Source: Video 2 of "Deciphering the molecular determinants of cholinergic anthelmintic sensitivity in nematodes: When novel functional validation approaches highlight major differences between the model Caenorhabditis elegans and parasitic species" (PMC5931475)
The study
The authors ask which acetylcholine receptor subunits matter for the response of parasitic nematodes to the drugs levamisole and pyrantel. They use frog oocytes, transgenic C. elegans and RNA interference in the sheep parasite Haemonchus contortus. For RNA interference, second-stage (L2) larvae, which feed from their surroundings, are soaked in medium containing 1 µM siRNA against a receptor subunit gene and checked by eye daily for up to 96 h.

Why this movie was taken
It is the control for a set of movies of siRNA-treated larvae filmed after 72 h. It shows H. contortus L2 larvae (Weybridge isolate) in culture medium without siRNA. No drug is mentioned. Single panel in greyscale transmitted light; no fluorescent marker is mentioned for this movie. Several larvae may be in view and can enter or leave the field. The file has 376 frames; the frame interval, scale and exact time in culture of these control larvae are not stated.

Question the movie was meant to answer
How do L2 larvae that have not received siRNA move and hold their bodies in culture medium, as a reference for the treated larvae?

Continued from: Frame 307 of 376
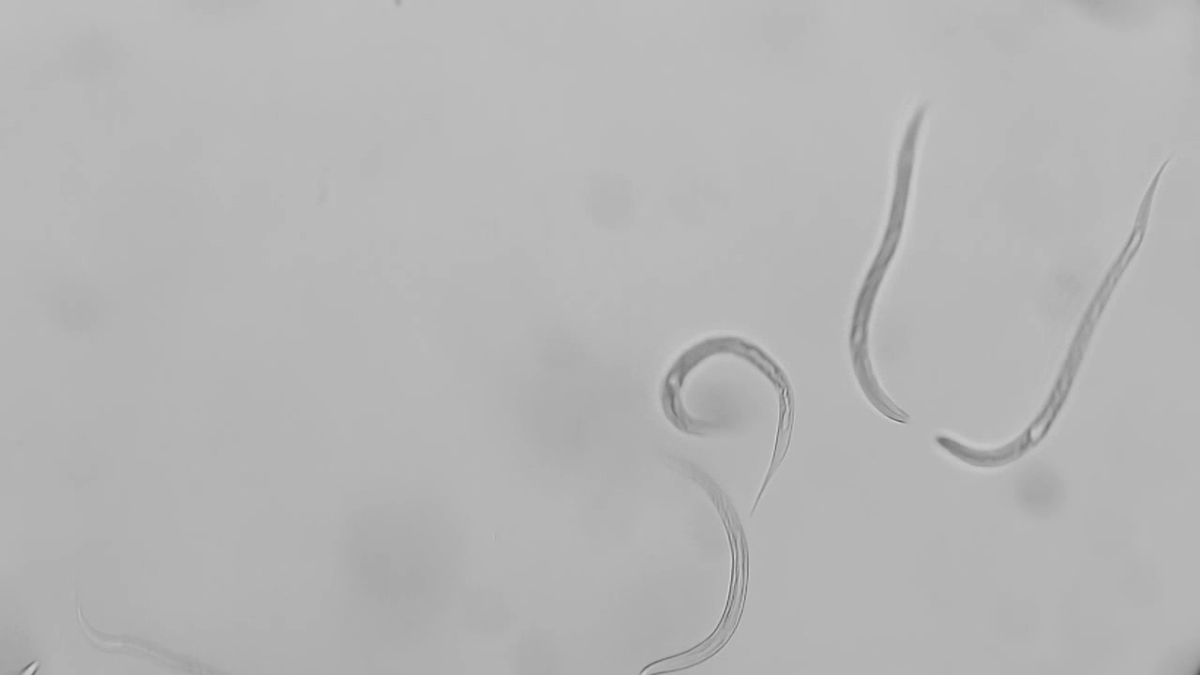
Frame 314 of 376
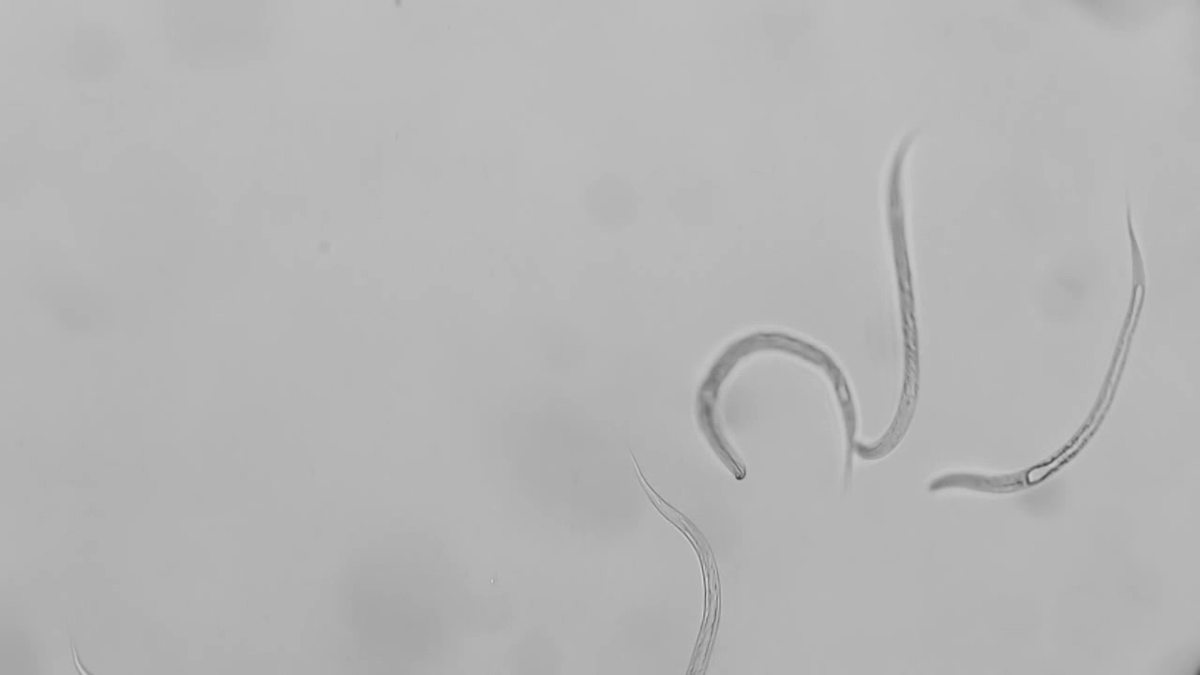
Three neighbouring larvae now reverse or release their front bends, each in its own phase. The upright larva between the other two is fastest: its front straightens, swings across and hooks tightly to the opposite side within a few frames, while the old bend behind it flattens. Excitation has probably switched sides at the head while the previously contracted muscle relaxed.

The looped larva opens into a broad arch as its front uncurls, so this coil too was a reversible contraction. Its opening begins before the upright larva's head reaches its tail, so touch did not trigger it; the two may also only overlap at different depths.

In the larva nearest the edge, the front flattens and its tip begins to turn the other way, while the bend spreads from the pharynx–intestine boundary into the midbody, consistent with a tailward wave.

The lower larva's C becomes shallower as its slender tail comes into focus. Its head is now out of view, so only the posterior half of its rhythm can be followed.

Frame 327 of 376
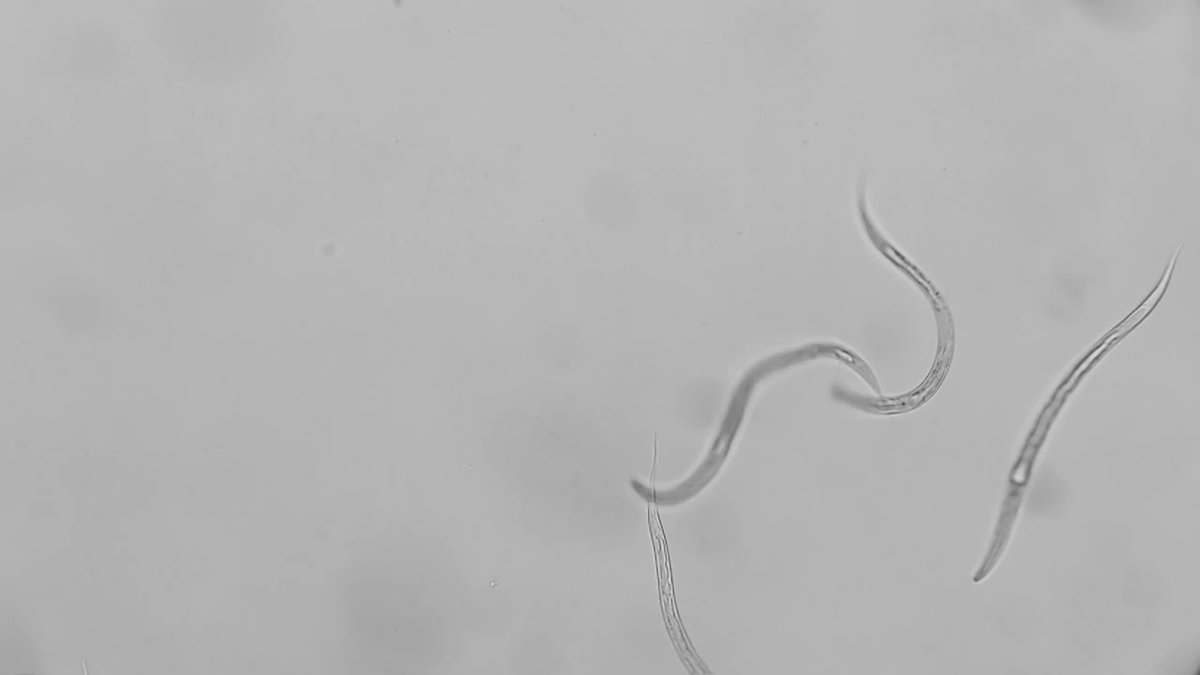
The larvae are completing the reversals they had begun, and two neighbours now show whole waves passing tailward. In the formerly looped larva, the front straightens and then curves to the opposite side, while the old arch shrinks and shifts toward the slender tail, leaving an S. In the upright larva, the tight head hook widens into a deep midbody curve, and its posterior takes an opposite bend. Muscle is probably being recruited successively from head to tail, with the opposing side relaxing at each level.

The larva nearest the edge reverses more quickly but less deeply: its front swings into line within the first few frames, then the whole body settles into a shallow opposite curve. The lower larva's visible posterior also straightens and reverses before the neighbour's head crosses it, so contact did not trigger this. Posterior muscle is therefore actively alternating in these controls; the persistent tail bends seen earlier are individual variation, not the rule. The overlapping pair keep bending freely.

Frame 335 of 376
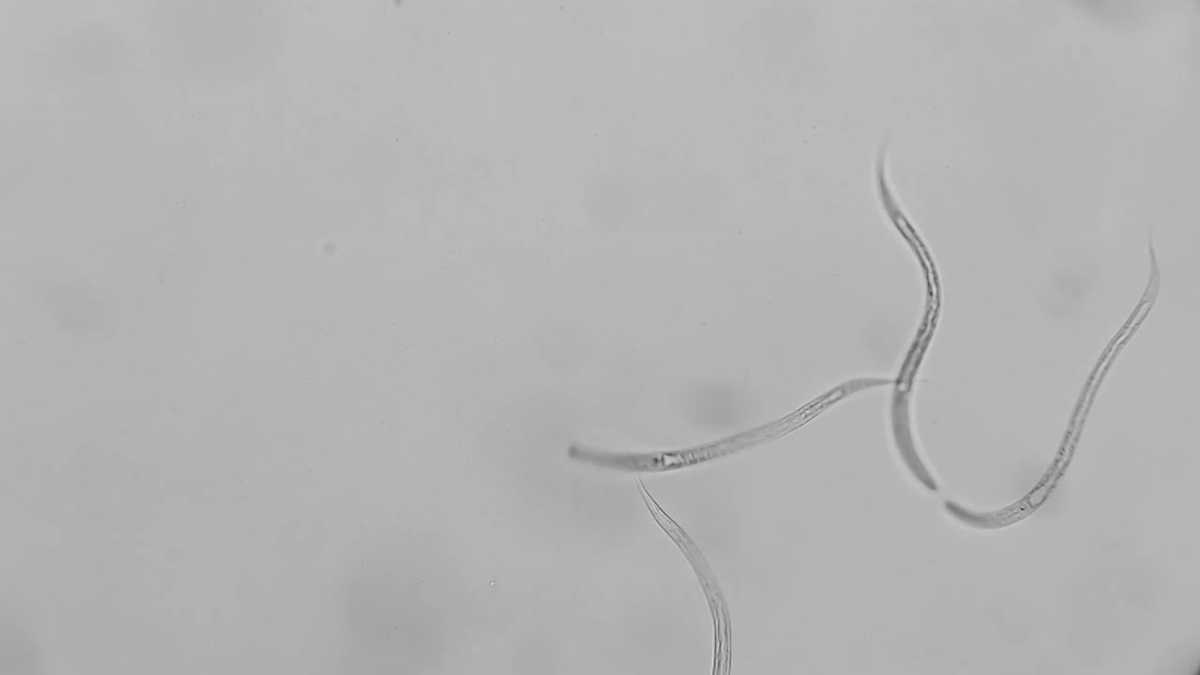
The larvae begin another half-cycle, with head bends switching sides again and posterior muscle following. The upright larva's front swings out of its hook almost at once, then curves steadily to the opposite side while the old midbody bend shallows and shifts tailward, leaving an S. In the larva nearest the edge, the front curls into a deep J that extends past the pharynx–intestine boundary. Muscle there has probably been recruited from the head back, with the opposite side lengthening.

The formerly looped larva instead flattens both bends of its S and ends nearly straight. This is probably relaxation between waves, because its earlier bends were strong and released smoothly. The lower larva's posterior straightens and arches the other way, a second reversal that strengthens the case for rhythmic tail activity.

The two heads that end close together began turning while well apart, so contact did not start either bend.

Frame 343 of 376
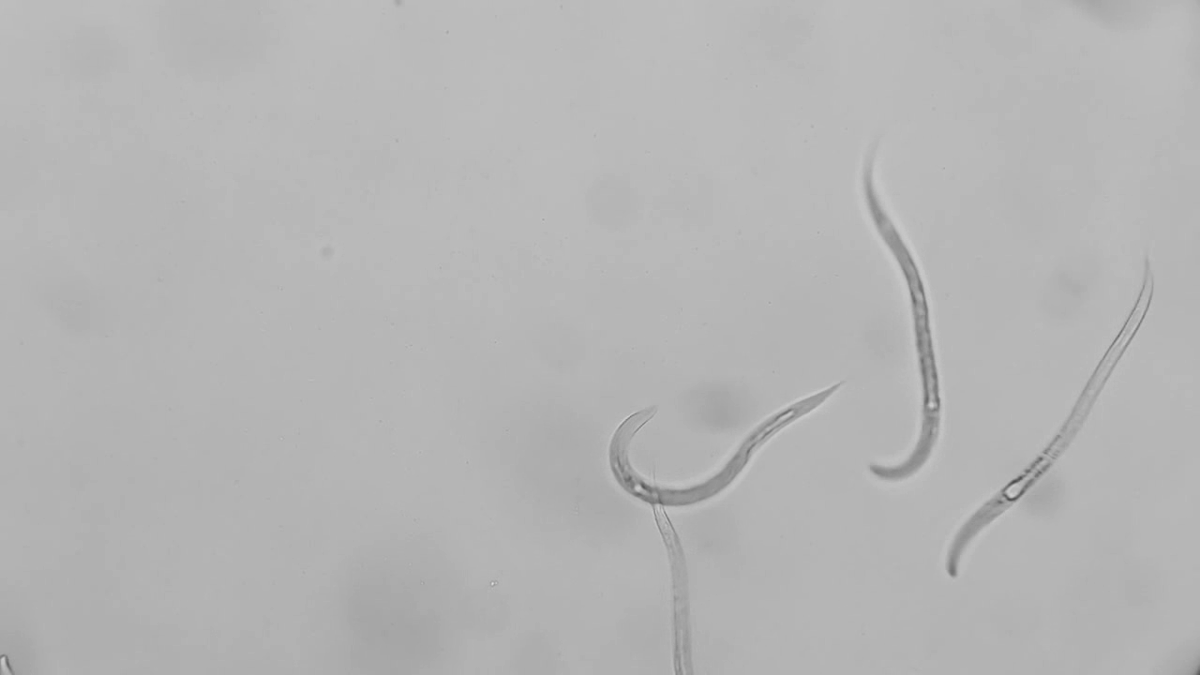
The larvae start another half-cycle, and the one that had flattened its S shows that this was a pause. Its blunt tip curls first, then the bend deepens past the pharynx–intestine boundary into a wide hook, while a shallow opposite bend forms behind it. Muscle on one side is probably being recruited from the head back again.

The upright larva and the larva nearest the edge bring their heads together, and only then do both reverse. The upright larva's front straightens and hooks to the opposite side within a few frames, as its older bends flatten. The other's J holds during the meeting, then opens quickly into a nearly straight body with its tip turned the other way. Touch could have prompted these reversals through head mechanosensory neurons, as in *C. elegans*, but both larvae reversed earlier without contact, so coinciding rhythms are equally possible.

The lower larva's posterior arch also straightens, continuing its tail activity.

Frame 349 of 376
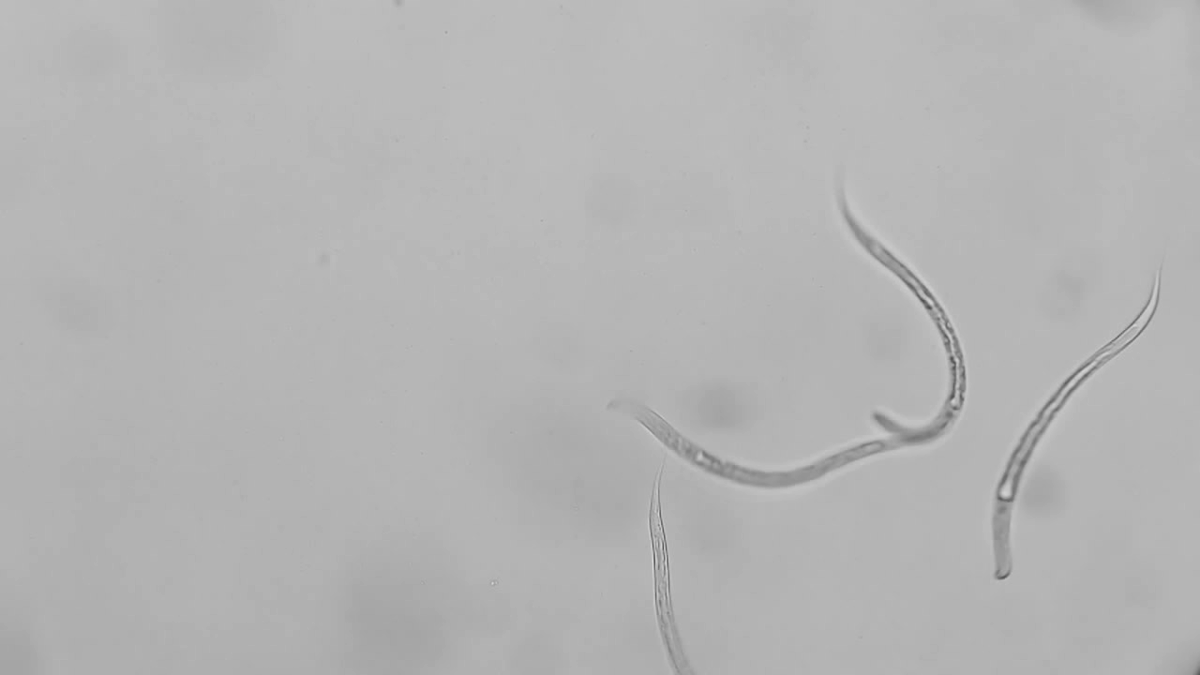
The larvae pass their latest bends tailward. The upright larva keeps its head hooked while the bend spreads past the pharynx–intestine boundary and grows into a deep midbody arch, with a shallow opposite curve left near the tail. Anterior muscle is probably still excited while the segments behind it are recruited.

The formerly looped larva does the reverse. Its front hook loosens slowly, then opens fast enough to blur, leaving a broad, shallow C with its tip beginning to turn away. The old bend has probably been released at the front as it moves into the midbody. This opening begins before its tail reaches the upright larva's head, so contact did not trigger it. The upright larva's head has not reversed by the end, though the encounter is too brief to rule out a touch response.

The larva nearest the edge carries its new bend from the front into the trunk, with its tail curving oppositely. The lower larva's tail bends gently the other way, so its posterior rhythm continues.

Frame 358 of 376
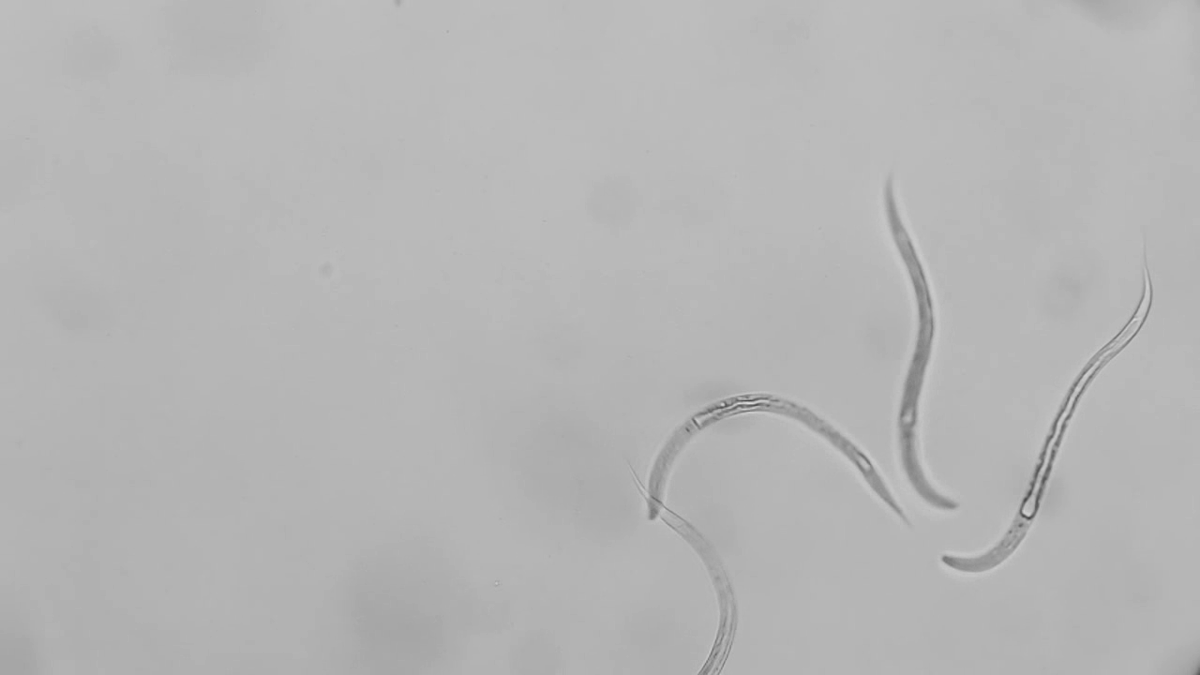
The larvae go through another half-cycle, and the formerly looped one now reverses almost its whole body. Its tip turns first, then the new bend spreads past the pharynx–intestine boundary as the old C flattens, until trunk and front form a deep arch the opposite way. Muscle on the newly shortened side has probably been recruited from the head back while the other side relaxed.

The upright larva's head hook opens within the first few frames, swings across and curves to the other side, while its midbody arch shrinks into an S. This follows the overlap with its neighbour's tail, so a touch response remains possible, but the timing roughly matches its previous half-cycle, which favours its own rhythm. The two then separate freely.

In the larva nearest the edge, a bend grows from the tip to the pharynx–intestine boundary more gradually, while its tail keeps the opposite curve. The lower larva's posterior straightens, then bends strongly, starting before its neighbour's head overlaps it.

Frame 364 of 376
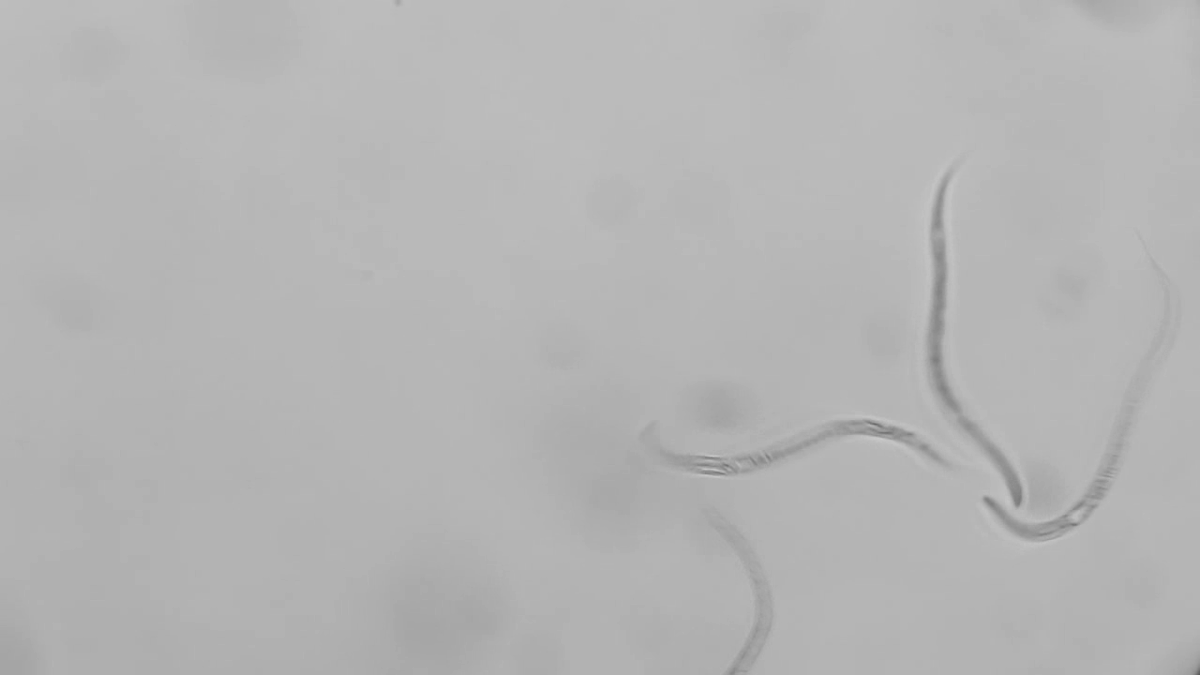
The larvae carry their latest bends tailward while new head bends begin. In the formerly looped larva, the front of the deep arch straightens first, then the tip curls to the opposite side, and the remaining arch shrinks and shifts toward the tail, leaving a shallow S. Anterior muscle has probably been released and its opposite side excited while posterior segments are still finishing the previous contraction.

The upright larva is at a similar stage: its bend moves back past the pharynx–intestine boundary into the midbody, the front straightens, and only its tip has begun to turn the other way. This turn starts before its head reaches its neighbour's, which weakens touch as the cause of the reversal at their earlier meeting and favours an internal rhythm.

The larva nearest the edge instead deepens its J, with the curve now including the pharynx–intestine boundary, and does not reverse as the heads converge. The lower larva's tail separates freely but blurs, so its rhythm cannot be judged here.

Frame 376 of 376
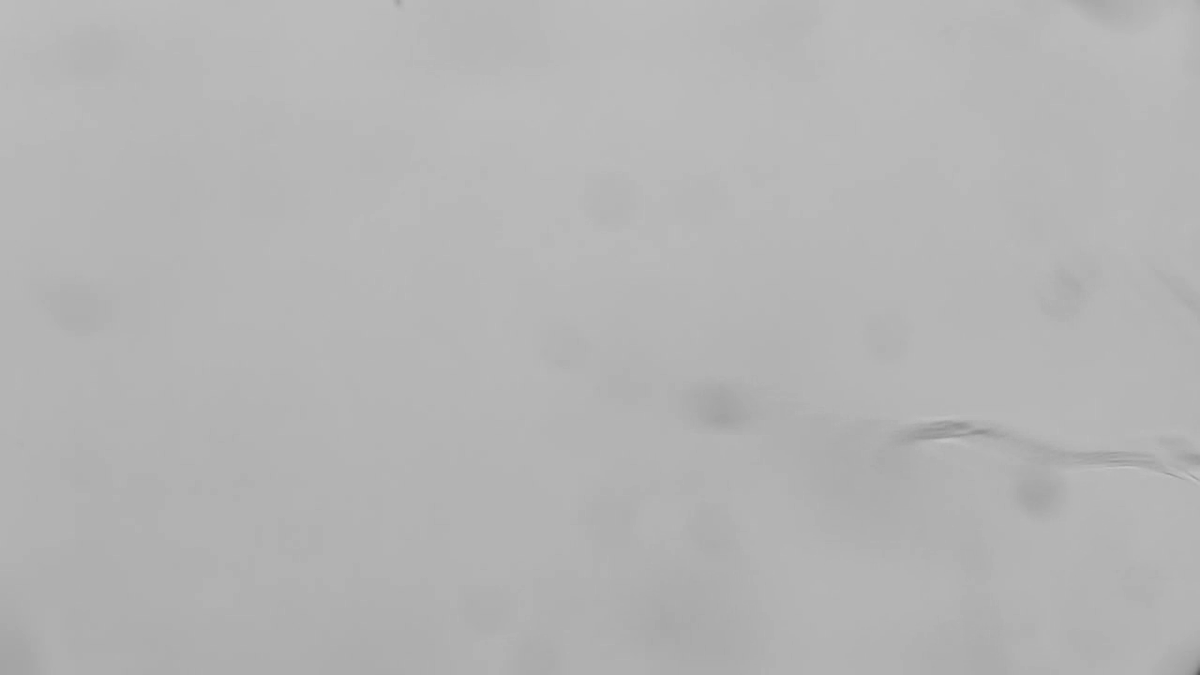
The larvae complete one more set of head bends before leaving view. The formerly looped larva curls its front into a deep J, then straightens it and begins to swing it the opposite way as the bend moves into the midbody. Anterior muscle has probably switched sides while the previous contraction is passed tailward. The upright larva deepens the turn it had already begun into a hook, and its head crosses its neighbour's without interrupting this.

The larva nearest the edge opens its J just after that crossing. It also opened after the earlier meeting, so touch remains possible for this individual, though its bend was already mature and due for release. The lower larva's posterior straightens.

All then blur and shift together, probably from stage, focus or medium movement, so the emptying field does not mean paralysis. Across the movie, the control state is unsynchronised, reversible bending with pauses, passing coils and, in some individuals, persistent tail bends. One control also stood almost still in a bent posture for about 50 frames, so one motionless larva would not show an siRNA effect; the loss of rhythm would have to last longer or affect many larvae.

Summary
An *H. contortus* L2 larva swims by contracting body-wall muscle on one side while the opposite side lengthens, and by passing that bend tailward against a pressurised cuticle. In *C. elegans*, cholinergic motor neurons excite the muscle; GABA inhibition is not needed for slow alternation but sustains fast alternation (PMC7986531). From frame 1 the larvae held varied postures, and by frame 48 they were reversing their bends. The most regular swimmer repeated its cycle about every 20 frames, with its rear half following its front by about a quarter cycle (frames 48–95). A larva coiled into a loop near frames 136–146, opened, re-formed the loop from about 175 and released it by 204, so deep coils were reversible. Three larvae kept persistent tail bends: one hooked, one wavy and one sharply folded. The folded larva flipped its front, then stood almost still from about 232 to 283. Several larvae straightened by frame 297 and bent again by 307, so straightness was a pause. From 307 to 364, neighbours repeatedly reversed their head bends and passed them tailward, unsynchronised. At the end, the larvae blurred and shifted together, probably from stage, focus or medium movement. Times are frame numbers because the interval is not stated.

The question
Untreated larvae mostly stay flexible and active. They alternate C, S, J and looped shapes, start most bends at the head, pass many tailward, and pause briefly when nearly straight. There is no general spastic or flaccid paralysis, but one larva held a bent posture for about 50 frames. Tempo varies widely: about 20 frames per cycle in the fastest, about 45 in another (frames 48–95), and nearly that long for a single reversal in the wavy-tailed larva (217–264). Frames 1–95 show basic swimming, 189–217 reversible coils, 232–283 a standstill, 297–307 recovery from pauses, and 307–364 repeated waves. Persistent tail bends and one motionless animal belong to the control range, so neither alone should be read as an siRNA effect. The movie answers clearly for posture and motility type, but only partly as a quantitative reference: few larvae are followed, drift obscures speed, and frame interval, scale and culture time are unknown.

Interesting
First, the hooked larva kept its tail curled while its trunk and head bent freely, for as long as the tail was in view (frames 1 to about 235). Another larva filmed in culture medium (S1 Video) also keeps its posterior bent while its head sweeps, so this is not peculiar to one animal. The hook changed tightness, so sustained tail contraction is possible, but so is local stiffness, injury or incomplete moulting. I am confident of the persistence but not the cause. A muscle relaxant, followed by high-resolution imaging of muscle and cuticle, could separate these.

Second, the sharply folded larva stopped bending almost everywhere while its neighbours swam (frames 232–283), and other larvae mainly moved their fronts, one of them later bending nearly its whole body (264–297). Rhythmic drive may switch off or reach posterior muscle only at times. Confidence in the standstill is high, but in the cause low, because its release was not seen and out-of-plane bends may be missed. Longer three-dimensional tracking, with gentle touch during a standstill, would tell a resting state from a failing muscle.

Third, two larvae reversed around a head meeting near frame 343, one opened its J after another crossing near 367, and the coil opened near 202 just as another head swept up to it. Touch could trigger reversal, but similar reversals occurred without contact, so confidence is low. Timed gentle touch at different bend phases, compared with untouched larvae, could distinguish touch from internal rhythm.

